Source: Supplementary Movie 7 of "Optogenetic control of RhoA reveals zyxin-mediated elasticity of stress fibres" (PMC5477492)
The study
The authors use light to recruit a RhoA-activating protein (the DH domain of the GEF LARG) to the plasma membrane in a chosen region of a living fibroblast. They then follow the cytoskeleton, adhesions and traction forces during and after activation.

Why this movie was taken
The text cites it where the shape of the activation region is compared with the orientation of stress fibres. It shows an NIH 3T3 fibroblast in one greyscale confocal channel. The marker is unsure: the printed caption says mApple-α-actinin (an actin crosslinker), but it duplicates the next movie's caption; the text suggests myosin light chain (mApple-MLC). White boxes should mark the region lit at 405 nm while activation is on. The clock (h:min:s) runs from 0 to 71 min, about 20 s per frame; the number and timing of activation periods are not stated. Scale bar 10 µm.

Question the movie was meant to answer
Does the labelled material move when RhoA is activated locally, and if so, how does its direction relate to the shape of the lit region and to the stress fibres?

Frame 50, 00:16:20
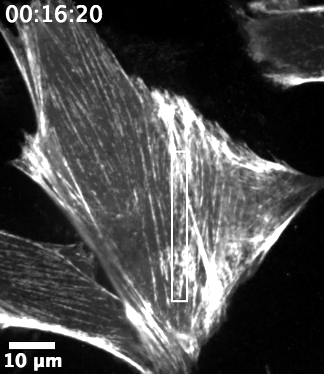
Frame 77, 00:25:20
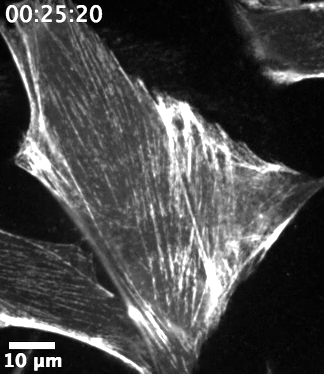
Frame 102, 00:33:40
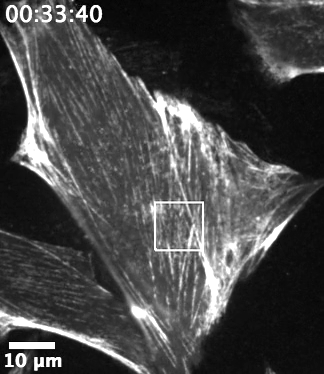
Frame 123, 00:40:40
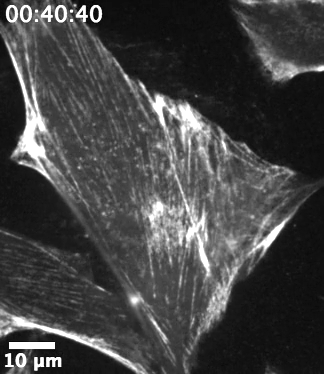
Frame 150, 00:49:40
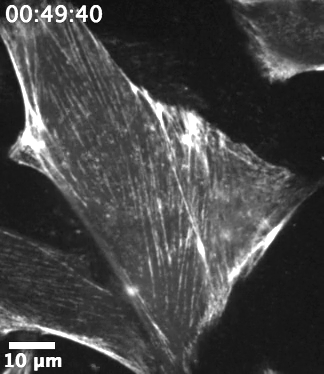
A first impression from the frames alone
Fine label fills the square too soon to be explained by inward sliding alone. Seen in frames: the middle of the square is sparse at 30:20 (frame 92). By 32:20-34:20 (frames 98-104) fine short dashes occupy most of an interior about 11 µm wide. At the sliding speed in the notes, about 0.2 µm/min after a lag, material would have moved well under 1 µm from the edges by then. Inference: there may be two components, a rapid local appearance of small myosin or actin assemblies across the lit area, shaped by the box, and a slower fibre-guided sliding. In other work, ROCK-driven light chain phosphorylation promotes myosin II filament assembly. Some mApple-based sensors also brighten after blue or violet light, so a photochemical rise must be excluded, although that alone would not create a new dash texture.

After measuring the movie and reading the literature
Label gathers locally before fibres slide in
In one fibroblast lit over a square to switch on RhoA, the labelled contractile material (probably myosin) brightens across the sparse part of the square within about a minute, several times faster than the measured inward sliding can supply, which fits the source paper's picture of local build-up followed by flow.

Lighting a square of this fibroblast makes the label accumulate inside it; the question is whether sliding along stress fibres brings it in. The decisive control, 405 nm light without the GEF, is not available, so the cause is inferred.

The box is present from frame 93. The core is flat for two lit frames, departs from trend at frame 95, is 40% up at frame 104 and doubled by frame 122; it peaks about four frames after the box ends, then falls. Unlit areas do not rise likewise, and there is no front moving in from the edges. The first reader's new dash texture is not supported: relative contrast barely changes and the pattern turns over as fast in an unlit area.

A continuity test with measured flow gives the main result. In the sparse left two-thirds, inflow supplies 10-20% of the early gain, 54-63% later and all or more at the end. Synthetic pure inflow, analysed the same way, reads 82-106%, so the method would have detected it. Against this, the right third is balanced by inflow from the start, and the full-width early share, 0.39-0.46, has an interval of 0.10-0.89.

Across six activations in five movies, prompt local gain occurs in six, and upper-bound inflow is below the gain in the first 100 s in five; s4 goes against it. Beyond that window only the square keeps a deficit. Fold gain is greatest in the darkest pixels in four of four tested. The fibre-parallel rectangle also fills along its length, but only over several minutes.

Photochemistry is unlikely here, because there is no step at light-on and growth outlasts the light; in the alpha-actinin movie, with a quick rise and plateau, it is not excluded. A different fluorophore, mCherry-zyxin, also accumulates.

The source paper already plots the local myosin and actin rise and its drop under ROCK or formin inhibition, and its model places local accumulation before flow. It gives no mass balance in what I read. Separate flow and direct-recruitment phases of myosin are known in Drosophila in the opposite order, and in-place ventral myosin pulses in U2OS cells.

So the core observation is real but expected and largely in the source paper. What is left is a partition measured decisively in part of one square in one cell; a cytosolic source and filament assembly remain untested.

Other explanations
(1) Inflow alone. FOR: right third balanced, full-width interval reaches 0.89, s4 inflow exceeds gain from the start. AGAINST: positive control shows the method would have detected it in the left two-thirds; no front. About 0.08 for the left two-thirds; not excluded for the right third.
(2) 405 nm photochemistry of mApple. FOR: no GEF-free control; s9 (alpha-actinin) shows a quick rise of about 20% then a plateau, so a photochemical part there is not excluded; additive photoactivation of a diffuse pool would also favour dark pixels. AGAINST here: flat in the first two lit frames, accelerates later, still rises about 4 frames after the box ends; ROCK inhibition lowers the MLC rise under the same light, and mCherry-zyxin, a different fluorophore, also accumulates (Fig. 1h, Fig. 5c). About 0.05.
(3) Focus or thickness change. FOR: single plane; the dark core may lie under the nucleus, not imaged. AGAINST: confined to the box, reversible, neighbouring fibres unchanged. About 0.06.
(4) Scaling, splice or overlay. AGAINST: no duplicates, no step at frame 93, lines excluded. Under 0.01.

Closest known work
Nearest: PMC5477492 (source, opened): same local accumulation, prompt onset, ROCK dependence and order (accumulation, then flow). Left as new: only the share of the gain supplied by flow, in one square, and the bias of fold gain to dark pixels.
PMC4958320 (opened, passages): Drosophila cellularization separates cortical flow from direct cytoplasmic recruitment of myosin by PIV and total intensity; same two components, opposite order, no light control.
PMC7877910 (opened, passages): spontaneous NMIIA pulses at the ventral cortex of U2OS cells, mostly under the nucleus, build stress fibres de novo; same in-place appearance, not light-driven.
PMC1762308 (abstract only): Rho kinase recruits myosin to the equatorial cortex through light chain phosphorylation in S2 cells.
PMC6063732, PMC7546906, PMC9989885 (abstracts only): flow-linked ring accumulation; optogenetic force generation.

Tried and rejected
- Whole-cell conservation: signal outside the box falls far more than the box gains and was already falling, so no closed budget.
- My first statement that narrow boxes never discriminate was too broad: in the first window 4 of 5 have inflow below gain (strip, s3, s9, s11), s4 does not; afterwards inflow mostly exceeds gain.
- s4's first lit frame dims outside the box, so its control-normalised value there is unsafe.
- New dashes: rejected.
- 'Rapid' does not hold for the fibre-parallel rectangle, which lags by minutes; its fibres are slightly oblique, so some inflow through the long sides is possible.
- One-off image jump at frame 26 is remote.

